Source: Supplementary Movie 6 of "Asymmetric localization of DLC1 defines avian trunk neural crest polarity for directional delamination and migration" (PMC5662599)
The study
The authors electroporate chick embryo neural tubes, culture pieces of them on fibronectin-coated dishes, and film the neural crest cells that emerge, to test what DLC1, a protein that switches off the small GTPase RHOA, does in these cells.

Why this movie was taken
It is the dominant-negative condition in a set of three; the companion movies show a GFP vector control and DLC1 overexpression. The cell carries DN-DLC1, a shortened DLC1 without its RhoGAP and START domains, meant to interfere with the cell's own DLC1. Red is Lifeact-mCherry, which labels the actin cytoskeleton; green marks cells expressing DN-DLC1 (the vector carries a nuclear-targeted EGFP). Single panel, confocal time-lapse, 1 min between frames, 40 min in total. The movie opens with a text card. No clock is visible in the frames supplied. The scale bar has no printed length; the matching figure panel gives 20 µm.

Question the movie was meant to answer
What do the shape, actin-based protrusions and movement of a neural crest cell look like over time when it expresses DN-DLC1?

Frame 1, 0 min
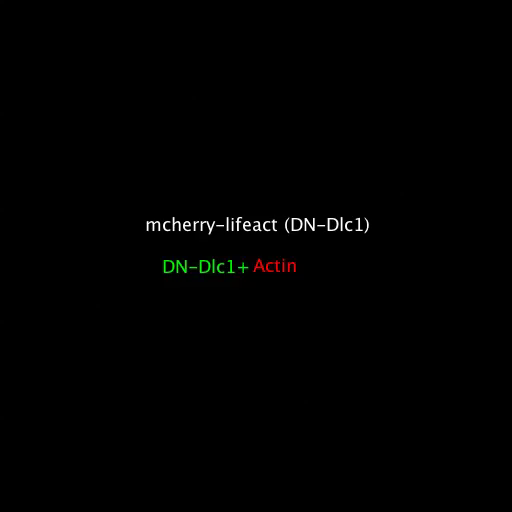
Trunk neural crest cells leave the dorsal neural tube by epithelial-to-mesenchymal transition and crawl away. On fibronectin, integrins give them grip, and Rac- and Arp2/3-driven actin assembly typically pushes out lamellipodia at the front. RHOA, acting through ROCK, myosin II and formins, builds contractile bundles that brace the cell and pull in its rear. A cell moves persistently when these activities are kept in different places, and RHOA must also be turned off locally. DLC1 does this by speeding GTP hydrolysis on RHOA, and in other cell types it works partly at focal adhesions.

DN-DLC1 lacks the GAP and START domains, so it cannot inactivate RHOA itself and probably competes with native DLC1 for its partners or sites. If it works, RHOA activity should be too high or misplaced, which could alter where the cell protrudes, how it retracts and whether it keeps a single front. Lifeact-mCherry will report the actin filaments behind those behaviours, while nuclear EGFP identifies the expressing cell and marks its nucleus. Neither reads RHOA activity directly.

The cell's state is still unknown: this frame is only the title card naming DN-DLC1 and actin, so its shape, polarity and movement cannot yet be judged.

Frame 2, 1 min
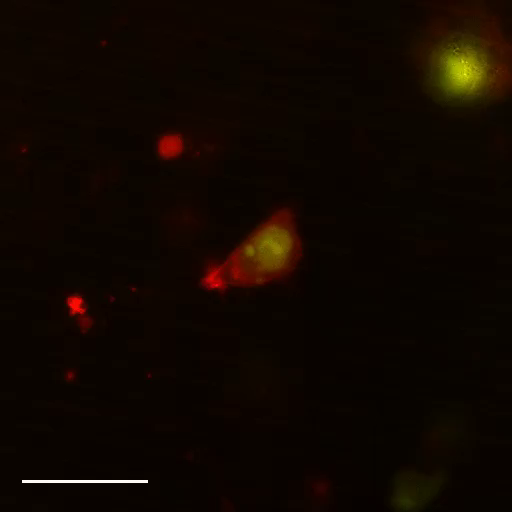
The DN-DLC1 cell is compact and poorly spread, about 20 µm long if the bar is 20 µm, and its filamentous actin is gathered at one end. Nuclear EGFP confirms that it expresses the construct. Lifeact-mCherry is strongest in a small, ragged tip where the cell body tapers, while the nucleus sits in the broad opposite end, which has only a dim, fairly smooth actin border. No wide, flat lamellipodium or thick stress fibres are visible.

The actin-rich tip could be a small protrusion pushed out by local polymerisation, or a contracted tail still held to fibronectin; only its later movement can tell. Excess RHOA contractility would fit the limited spreading, but a thick, loosely attached cell would look similar. The small EGFP-positive body beside the nucleus may be a micronucleus or reporter aggregate. With no earlier image of the cell, its polarity is apparent but its direction is not.

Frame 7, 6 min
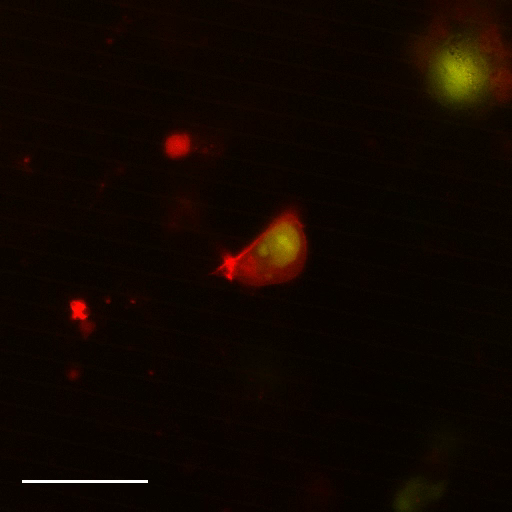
The DN-DLC1 cell is contracting toward its nucleus more than it is crawling. Its actin-rich tip draws in by about 2–3 µm, while the broad nuclear end barely advances and puts out no lamellipodium. From about 3 min a straight actin cable becomes distinct along one flank, running from the tip toward the nuclear end, and it strengthens through 6 min. The opposite flank bulges into a smooth, rounded border.

A taut cable on one side with rounding on the other suggests actomyosin tension pulling against a tip still anchored to fibronectin. The tip condenses into a star-shaped focus with thin spikes, probably retraction fibres left where adhesions hold, although short filopodia would look similar. This favours the contracted-tail reading of the tip over a growing protrusion, but it could also be a failed front withdrawing. RHOA–ROCK activity left unchecked would fit, though myosin and RHOA are not labelled and control cells also retract.

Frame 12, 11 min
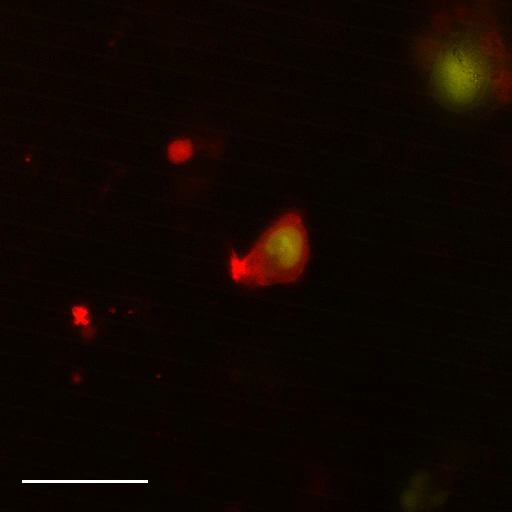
The DN-DLC1 cell keeps shortening from its actin-rich end but does not crawl. After allowing for drift of the whole field, the tip draws in only about 1 µm while the nuclear end stays nearly in place, still without a lamellipodium. The long outward spikes shorten between 6 and 8 min, and the star condenses into a thick wedge across the tip, with one spike now pointing sideways. This fits distal adhesions letting go and their actin collapsing into the retracting end, though local polymerisation could add to the wedge.

The flank cable weakens and is indistinct by 11 min, when that border bulges beside the nucleus and pinches in near the tip. Tension along it has probably eased as the anchor slipped, though the bundle may have left the focal plane. Contractility therefore looks changeable rather than locked into a lasting stress fibre. Actin concentrated at one end without advance fits mislocalised RHOA activity, which remains unmeasured.

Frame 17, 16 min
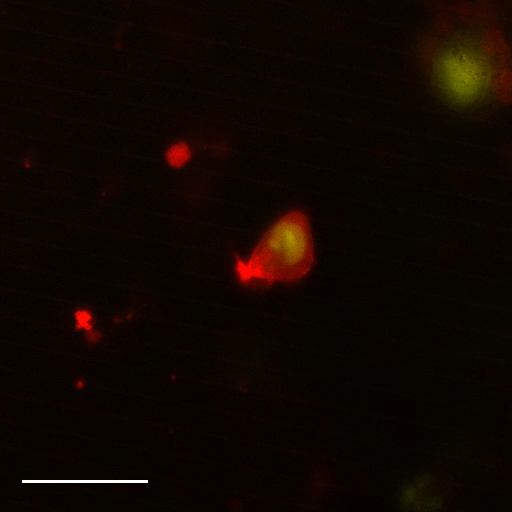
The DN-DLC1 cell is rearranging its actin without travelling. Relative to the drifting debris, both ends shift by less than about 1 µm. From about 14 min, filamentous actin is no longer confined to the wedge at the tip: the dense, irregular actin grows inward along one side of the cell body, its area rising from about 7 to 10 µm² by 16 min, though it still stops 2–3 µm short of the main nucleus. Actin is probably flowing inward from the tip under myosin tension, or a contractile bundle is assembling there. New polymerisation, or the band coming into focus, could look the same.

Beside the band, a faint, ragged fringe appears at the cell edge. It could be a small ruffle, a bleb or a thin membrane fold, but it does not grow into a lamellipodium. The sideways spike persists, so the tip probably still holds some fibronectin. At the nuclear end, small actin spots appear by 15–16 min without spreading. This favours local, shifting contraction over stable front–rear polarity, consistent with disturbed RHOA control but not proof of it.

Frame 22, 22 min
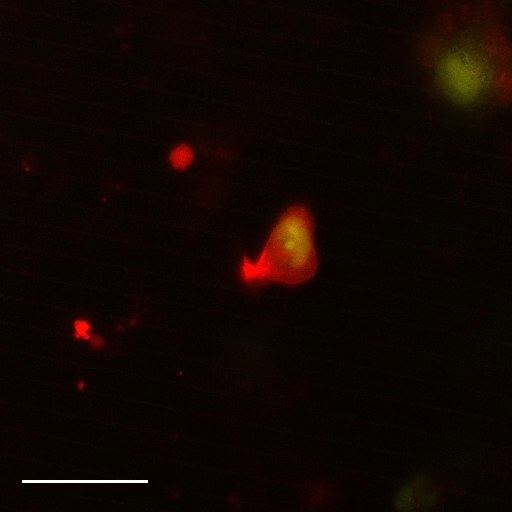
The DN-DLC1 cell still pulls against its actin-rich tip without crawling. The tip moves no more than the drift of nearby debris, and the nuclear end extends by at most about 1 µm, with no lamellipodium. The dense actin at the tip does not shrink overall; it dips slightly at 18–19 min and then stretches along the opposite flank. By 21–22 min that flank is straight to slightly concave, with a thin actin line running from the tip toward the nucleus and a narrower neck behind the tip, while the border on the side of the earlier band smooths and rounds. Actomyosin probably reassembles along the straight flank, although a focus shift could also alter the pattern.

The nucleus changes shape too, lengthening from about 6.4 by 5.5 µm to 7.7 by 4.7 µm and becoming notched on the side facing the actin-rich tip. The small EGFP-positive body now overlaps it. The nucleus may have been squeezed by the cytoskeleton, or may simply have turned. Persistent anchorage with shifting contraction but no working front fits poorly restrained RHOA, but the control is needed to judge this.

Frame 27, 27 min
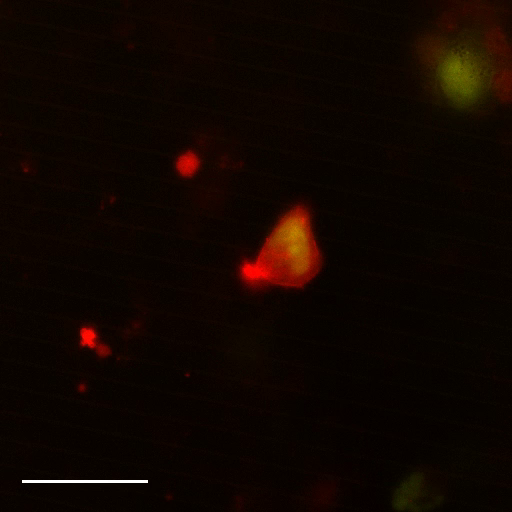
The DN-DLC1 cell remains in place, but its tension probably spreads from the tip to the edge of the cell body. From about 25 min the nuclear end loses its smooth, rounded outline. By 27 min it has distinct corners joined by straight or slightly concave borders, and a thin actin line traces much of the edge. Corners of this kind usually form where a cortex under actomyosin tension is held by adhesions, so the cell may have gained or strengthened grip around the nuclear end. A focal plane nearer the dish could also sharpen the edge.

The nucleus lengthens further, to nearly 9 µm, and bends into a crescent with its hollow side toward the actin-rich tip, while nuclear EGFP remains about seven times brighter than EGFP in the cytoplasm. The envelope is therefore still holding its contents, although the nucleus is probably under load. The far side of the cell extends by at most about 1 µm, without a lamellipodium. At the tip, the spikes shorten and the star becomes a rounded actin clump whose centre barely moves. Contraction with no leading front fits unrestrained RHOA. Nearby debris drifts unevenly, so the submicron displacements in earlier notes are uncertain.

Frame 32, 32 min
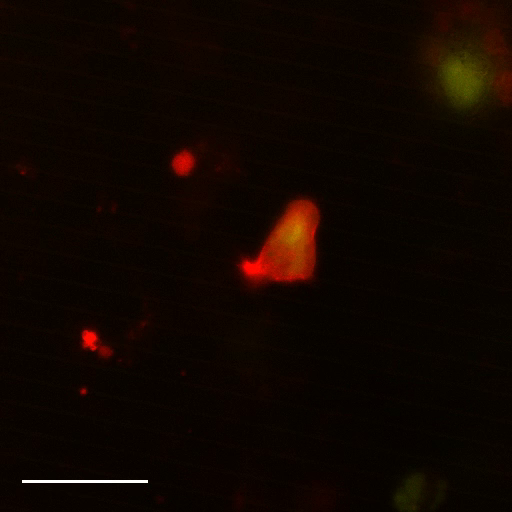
The DN-DLC1 nucleus begins to lose its EGFP to the cytoplasm while the cell is still pulling on its anchor. Nuclear EGFP is about seven times brighter than cytoplasmic EGFP through 30 min, then nearly six times at 31 min and four times at 32 min, while the cell's total EGFP and that of other cells nearby hardly change. The reporter is therefore moving out of the nucleus rather than fading. The crescent nucleus probably has a leaky or ruptured envelope. In cancer cells, unrestrained Rho–ROCK actomyosin tears the envelope and releases nuclear reporters suddenly (PMC5527285), but entry into mitosis or early death could also release it.

Contraction shifts just before this. The corners seen at 27 min are mostly rounded off by 28–29 min, so any attachments there were short-lived. Filamentous actin then thickens along one flank from the tip to beside the nucleus, clearest at 29–30 min, and is thinner by 32 min. At 32 min the base becomes straight with an actin-lined edge, the far flank dents inward at a bright actin patch, and the end beyond the nucleus swells by up to 1 µm into a smooth, EGFP-filled lobe without an actin-rich rim. Cortical tension probably squeezes cytoplasm into it, as in a bleb. The tip hardly moves.

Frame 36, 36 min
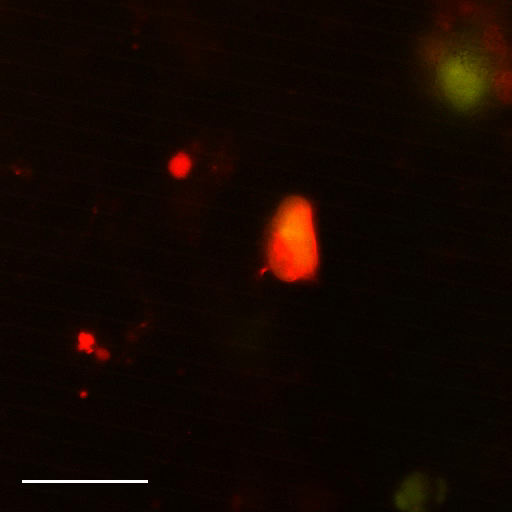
The DN-DLC1 cell loses most of its hold on fibronectin and pulls its anchor in, yet it does not crawl away. The actin-rich tip yields by about 1 µm by 34 min, then jumps about 3 µm into the cell body within the next minute, leaving a few thin spikes behind. At 35 min straight actin fibres radiate from the retracted clump across the nuclear region, as expected of a contractile array pulled in with it. By 36 min only one short strand remains outside. This suggests tension building until adhesions fail, with the spikes as retraction fibres, and supports the anchored-tip reading.

EGFP had already spread before the release: by 33 min the nucleus is only about three times brighter than the cytoplasm, and it stays so through 36 min. Smooth lobes swell alternately at the base (33 and 35 min) and beyond the nucleus (34 min). They are poor in actin but filled with EGFP, so they are pouches of cytoplasm, more like pressure-driven blebs than lamellipodia. By 36 min the body is a smoother oval, shortened from about 16 to 14 µm. Its sudden brightening is shared by the debris and other cells, so it says nothing about thickness. Excess RHOA contractility fits, but cell stress, early death or mitotic entry could also round the cell and release nuclear EGFP.

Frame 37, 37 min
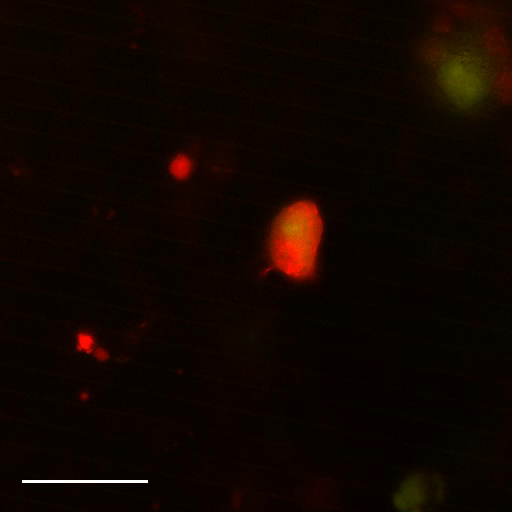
The DN-DLC1 cell rounds up a little further after losing its anchor. It shortens by just under 1 µm along its long axis, mostly by drawing in the nuclear end, and still makes no lamellipodium. The flank opposite the remaining strand, straight and actin-lined at 36 min, now bows out by about half a micrometre beside the nucleus and pinches in slightly nearer the base. Cortical tension there has probably eased or become uneven, letting cytoplasm push outward as the cell shortens. Its actin edge looks more broken, though the whole field dims in this frame, which could cause the same look.

Filamentous actin stays concentrated in the former tip region, so the front–rear asymmetry outlasts most of the anchorage. One thin strand still reaches outside, probably a retraction fibre holding fibronectin. EGFP has not returned to the nucleus: the nuclear signal is still only about three times the cytoplasmic one, as at 36 min. The barrier has therefore not visibly recovered.

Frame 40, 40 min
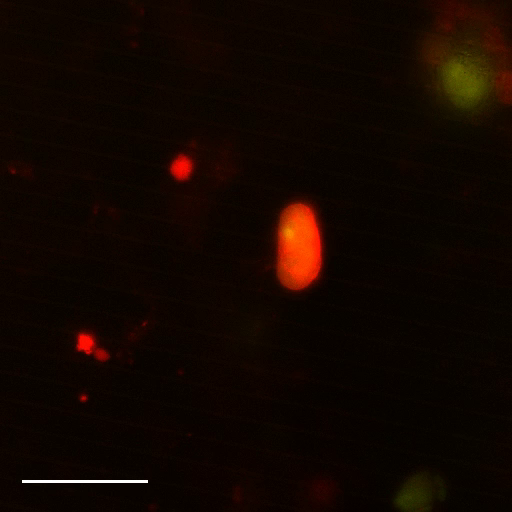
The DN-DLC1 cell is now blebbing and squeezing its contents from place to place, with almost no grip left. A smooth lobe with little Lifeact-mCherry swells about 3 µm from the strand-side flank by 38 min, shrinks to a remnant by 39 min and is gone by 40 min. It carries diffuse EGFP, so it is filled with cytoplasm. As it disappears, the base extends by 1–1.5 µm as another smooth, actin-poor lobe and the cell narrows. Cortical contraction probably pushes cytoplasm through weak sites, and re-formed cortex retracts them, as in blebs elsewhere.

The last strand fades to a trace, consistent with final detachment. The whole field is brighter again from 38 min and Lifeact-mCherry saturates across much of the cell, so the fate of the dense actin from the former tip cannot be judged. EGFP remains spread through the cell, with one compact bright spot, perhaps the small body seen earlier or condensed nuclear material. The nuclear barrier shows no recovery.

Over 40 min this cell contracted, leaked nuclear EGFP, detached and blebbed without a lamellipodium or sustained migration. That fits excess RHOA activity, but only the control and more cells can exclude poor health or early death.

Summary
A neural crest cell crawls when actin assembly pushes out a front and RHOA-driven actomyosin pulls in the rear, with DLC1 switching RHOA off where contraction is unwanted. DN-DLC1 is meant to disturb that control. After the title card, the expressing cell is compact, with filamentous actin concentrated in a spiky tip probably held to fibronectin. An actin cable sharpens along one flank from 3 to 6 min as the tip draws in, then fades by 11 min. Actin strengthens elsewhere later: inward from the tip at 14–16 min, along a flank at 21–22 min, at the cell edge at 27 min and along a flank again at 29–30 min. Tension probably shifts around a fixed anchor. Meanwhile the nucleus lengthens and bends into a crescent (18–30 min). Between about 31 and 33 min its EGFP spreads into the cytoplasm, the nuclear-to-cytoplasmic ratio falling from about 7 to 3. Smooth, EGFP-filled lobes swell at 32–35 min, and between 34 and 35 min the tip jumps about 3 µm inward, consistent with adhesion failure. By 38–40 min the mostly detached, oval cell makes actin-poor, bleb-like lobes.

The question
This DN-DLC1 cell is small and poorly spread. It changes from a tapered shape with an actin-rich tip (1–34 min) to a smooth oval (36–40 min). Its actin spikes are mostly retraction fibres or short filopodia, and its late lobes resemble blebs; no lamellipodium appears. It does not migrate persistently: its centre shifts a few micrometres, partly because the tip retracts, and uneven debris drift makes the net displacement uncertain.

Taking each scale bar as 20 µm, the companion control cell covers two to three times the area for most of its movie. It reaches about 40 µm across long, changing processes and carries its nucleus roughly 16 µm in 40 min. The DLC1-overexpressing cell is more compact, bristles with short spikes and hardly moves. So small size, loss of protrusions and blebbing set the DN-DLC1 cell apart, while poor migration is shared with excess DLC1. In a companion RHOA FRET movie the authors label DN-DLC1 cells as having high, unpolarised RHOA activity, which fits. With one cell per condition, and no RHOA or myosin label here, poor health is not excluded.

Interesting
First, EGFP leaves the nucleus within about two minutes, before the anchor fails, and does not return by 40 min. That it moved is well supported: total EGFP and other cells stay steady at 30–35 min, and the control's EGFP stays nuclear. The cause is uncertain. In cancer cells, unrestrained actomyosin ruptures the nuclear envelope and ROCK inhibition prevents it (PMC5527285); the crescent nucleus would fit. Early death or mitotic entry could look similar. Lamin and DNA labels, a caspase reporter and ROCK inhibition would decide.

Second, flank actin appears and fades within minutes. RHOA activity might travel in pulses even when DLC1 is disturbed. Confidence is low, because focus changes and few episodes could mimic this. A RHOA biosensor with labelled myosin II, imaged as fast z-stacks, would test it.

Third, lobes begin before the anchor fails, so detachment cannot have started them, although it may have helped the later rounding; partial loss of adhesion triggers actomyosin-driven rounding in other interphase cells (PMC10165398). Whether the tip's actin asymmetry survives detachment stays open: it is present at 37 min, but saturation at 38–40 min hides it. Labelled paxillin and laser release of the tip would help.

